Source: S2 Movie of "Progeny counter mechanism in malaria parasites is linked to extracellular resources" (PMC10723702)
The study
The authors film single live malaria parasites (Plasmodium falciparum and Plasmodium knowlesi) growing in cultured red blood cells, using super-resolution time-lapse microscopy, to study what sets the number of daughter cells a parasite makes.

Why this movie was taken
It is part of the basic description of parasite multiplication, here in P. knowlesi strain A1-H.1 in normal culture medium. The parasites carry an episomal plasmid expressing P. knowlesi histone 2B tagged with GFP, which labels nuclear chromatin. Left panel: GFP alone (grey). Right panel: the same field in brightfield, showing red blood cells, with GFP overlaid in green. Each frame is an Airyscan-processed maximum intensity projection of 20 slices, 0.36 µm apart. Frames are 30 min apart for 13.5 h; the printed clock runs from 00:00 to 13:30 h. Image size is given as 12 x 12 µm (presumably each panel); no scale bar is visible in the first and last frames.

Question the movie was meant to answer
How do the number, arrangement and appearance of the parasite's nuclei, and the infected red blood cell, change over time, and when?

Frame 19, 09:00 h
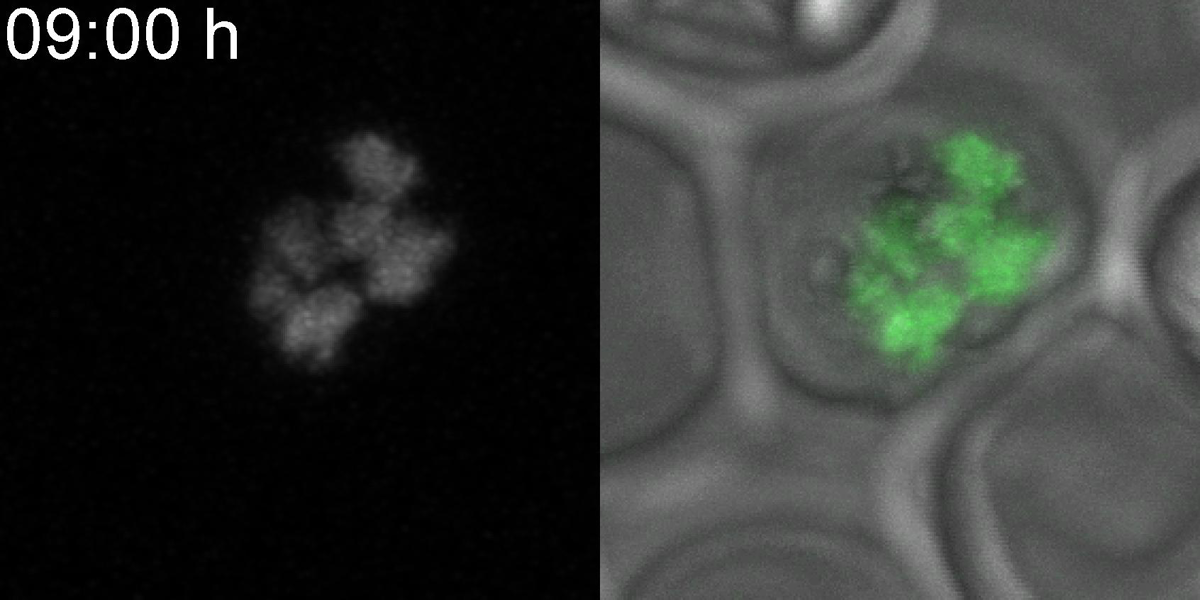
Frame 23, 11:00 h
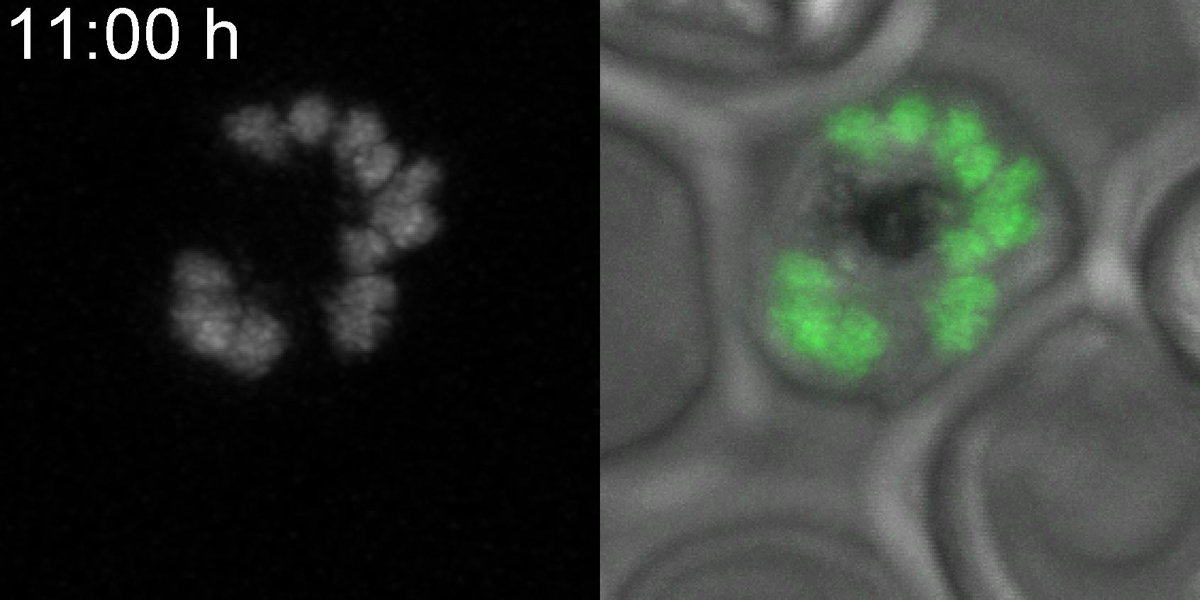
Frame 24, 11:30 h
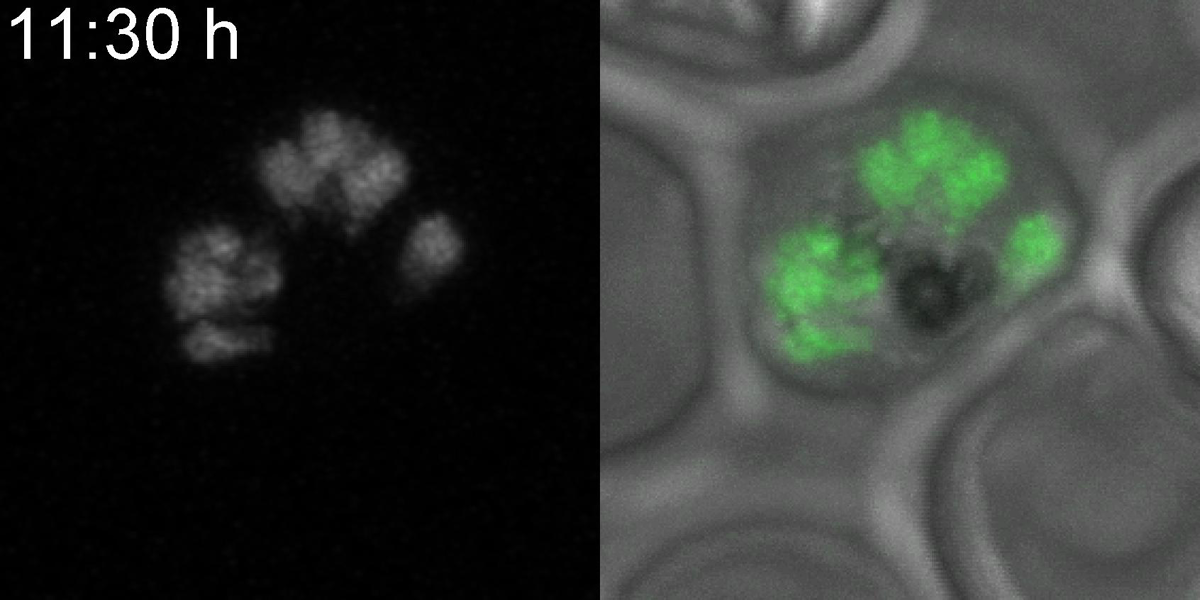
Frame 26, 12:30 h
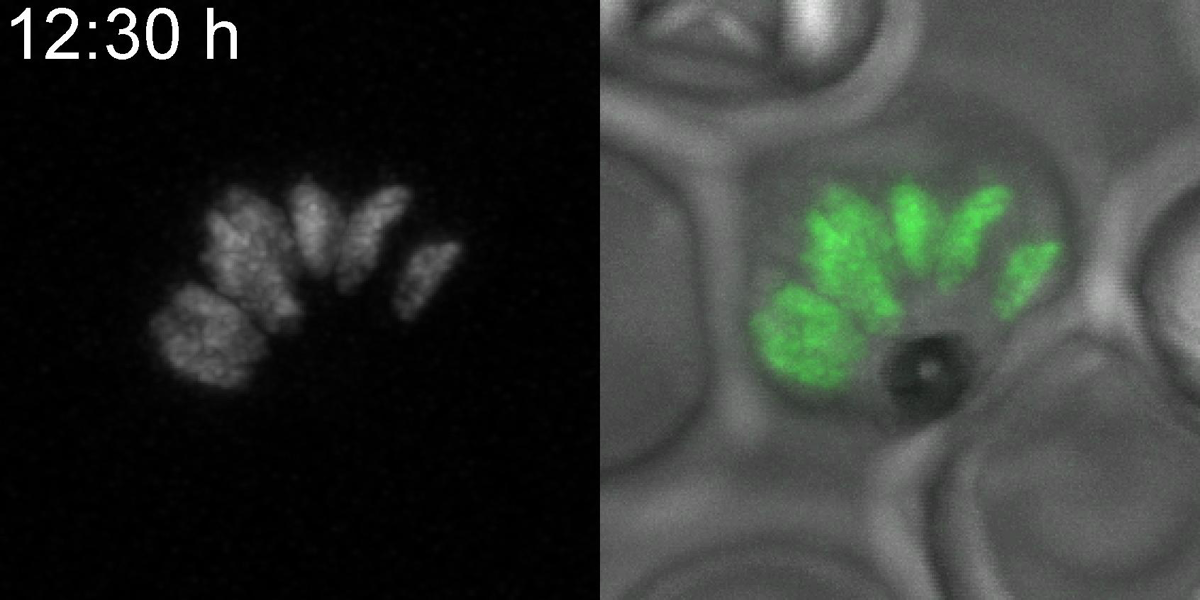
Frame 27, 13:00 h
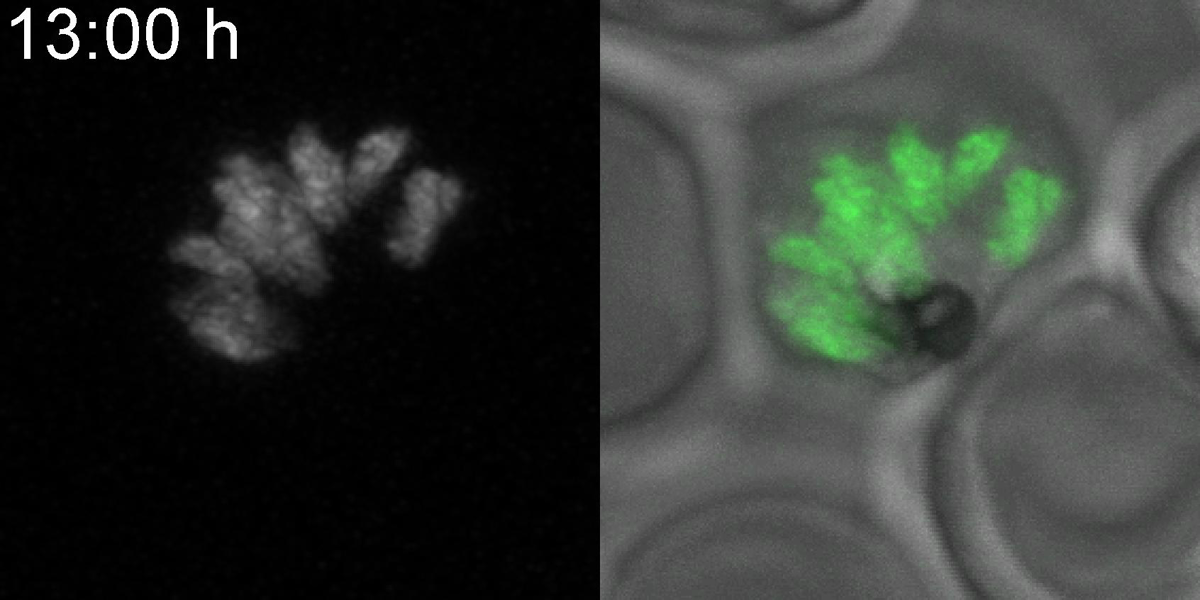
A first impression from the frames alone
The whole parasite appears to turn like a rigid body inside a still host cell, then stops in the last half hour before rupture. Seen: the main pigment cluster and a smaller dark body lie on opposite sides of the nuclei at 09:30 h. Both change position at 10:00 h and 10:30 h but stay roughly opposite each other, while the host outline holds. From 12:30 to 13:00 h the fan and pigment barely move once field drift is removed. Keeping this geometry suggests rotation of the whole parasite or its vacuole more than independent shuffling of nuclei. Inference: an unanchored schizont may be turned by its own activity or by passive forces, and the stop could mark segmentation, a change in the vacuole or anchoring at the host membrane. The background does not mention such motion. Thirty-minute sampling cannot separate one smooth turn from many random ones, and the stop rests on one interval.

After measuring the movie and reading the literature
Malaria pigment gathers as the parasite shifts about
In one filmed malaria parasite, nuclei and pigment move about inside the red cell before it bursts, but the pigment ends as one main dark mass, and the film does not show the parasite turning as one rigid block and then stopping.

The decisive test, a 3D rigid fit, cannot be run: the movie holds only projections. What follows rules out a simple turn in the image plane, not every tilt, and concerns one cell.

A malaria parasite finishing its nuclear divisions must pack nuclei into daughter cells and leave behind its pigment, the waste of digested haemoglobin. The first reader saw pigment and nuclei change position and proposed a rigid turn, then a stop before rupture.

The displacement is real. With drift removed against neighbouring red cells, the host outline holds while two pigment bodies lie 2.7-3.5 um apart in frames 20-22, on a line whose direction changes.

A rigid turn across the named interval is not supported. At 5 of 5 image settings, pigment forms at least two dark regions in 3 of 3 frames 20-22 and one dominant region in 5 of 5 frames 23-27, its spread falling from 1.4-1.9 to 0.7-0.8 um. Nuclei fit a rotation no better than an impossible mirror image in 5 of 7 intervals, though the same test recovers an artificial turn in 8 of 8 frames.

Some measurements go against my reading. Frames 18-19 are also compact (0.5-0.8 um), so gathering is not steady; focus, faint pigment or tilt may contribute. Interval 25->26 fits an 18-degree turn better than its mirror (0.83 vs 0.76).

The stop is one interval. Its nuclear similarity of 0.86 is the highest in the film, but 0.85 occurs twice hours earlier; two pigment measures disagree (0.15 or 0.67 um) after a field jump of about 1 um. In P. falciparum, 0 of 4 movies show a clear turn and stop, a weak test because species and pigment differ.

The best explanation, about 65%, is pigment gathering with non-rigid shifting of nuclei. Granular pigment is present from the first hours, and the one other P. knowlesi cell available, in S3B Fig, passes from granules to two bodies to one. Fusion and cause are untested.

This is largely known. Stained P. knowlesi schizonts have pigment that is scattered or 'collects into a single mass', and schizont movement in the red cell is used as a viability check in P. falciparum. The source paper's Fig 1C shows this cell but skips frames 20-22, and the passages found do not discuss such motion.

What remains is an undecided 3D reorientation in frames 20-22.

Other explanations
1. Rigid 3D rotation across all of frames 20-27: about 5%. For: bodies stay on opposite sides of the nuclei for 3 frames; 2.7-3.5 um could be one tilted rod; compact-spread-compact is what a tilting rod would give. Against: the mass stays single for 5 of 5 later frames while the nuclear pattern keeps changing.
2. A rigid 3D turn limited to frames 20-22, then gathering: about 20%; not excluded. Against: best angles +54 and -60 differ in sign and tie with the mirror.
3. Focus or projection artefact as the whole explanation of bodies appearing and vanishing: about 10%. For: GFP is a projection; brightfield focus changes; frames 18-19 compact; field jump at 25-27. Against: nuclei also rearrange, and S3B Fig shows the same order.
4. A specific stop or anchoring before rupture: about 5% (separate sub-claim). For: highest similarity of the film. Against: near-equal quiet hours earlier, n = 1 interval, inconsistent in P. falciparum, and published vacuole rounding is minutes before egress, below this sampling.

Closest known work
Nearest: PMC13183284 (opened at passages): P. falciparum schizonts live; 'movement of schizonts within the infected RBC' and 'hemozoin movement within the food vacuole' are used as viability signs; vacuole rounds about 8 min before egress. Same: movement inside the host cell. Differs: species, filming in seconds, no rotation analysis or stop in the passages read.
PMC2676309 (opened at passages): P. knowlesi schizonts in stained films, pigment 'scattered or collects into a single mass', position variable. Same: the pigment end states. Differs: fixed cells.
PMC3117855 (opened at passages): P. falciparum merozoite movement after vacuole breakdown when rupture is blocked. Differs: later stage, inhibitors.
PMC11731718 (abstract and introductory passages): vacuole rounding as first egress step.
PMC9255763 (not opened): DNA replication dynamics in both species.
Left as new: only a possible live time course (about 30 min between stills) of pigment gathering in one P. knowlesi cell.

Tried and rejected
In-plane rotation fit with mirror null, unrelated-frame null and synthetic control: no support in 20->25, weak support for 25->26, near-stillness in 26->27; cannot exclude tilt. First pigment spread was inflated by rim pixels in frames 25-26 and is replaced by a check, which also shows frames 18-19 compact. Darkest-point tracker hops between bodies and rim in frames 15-22; those steps discarded. Summed darkness (53-72 in 20-22, 95-119 in 23-24) depends on focus and is not a mass. S3 tubulin correlations are too low and S4/S5 cytosolic correlations too insensitive to score turning; S1 registration is poor after frame 11.

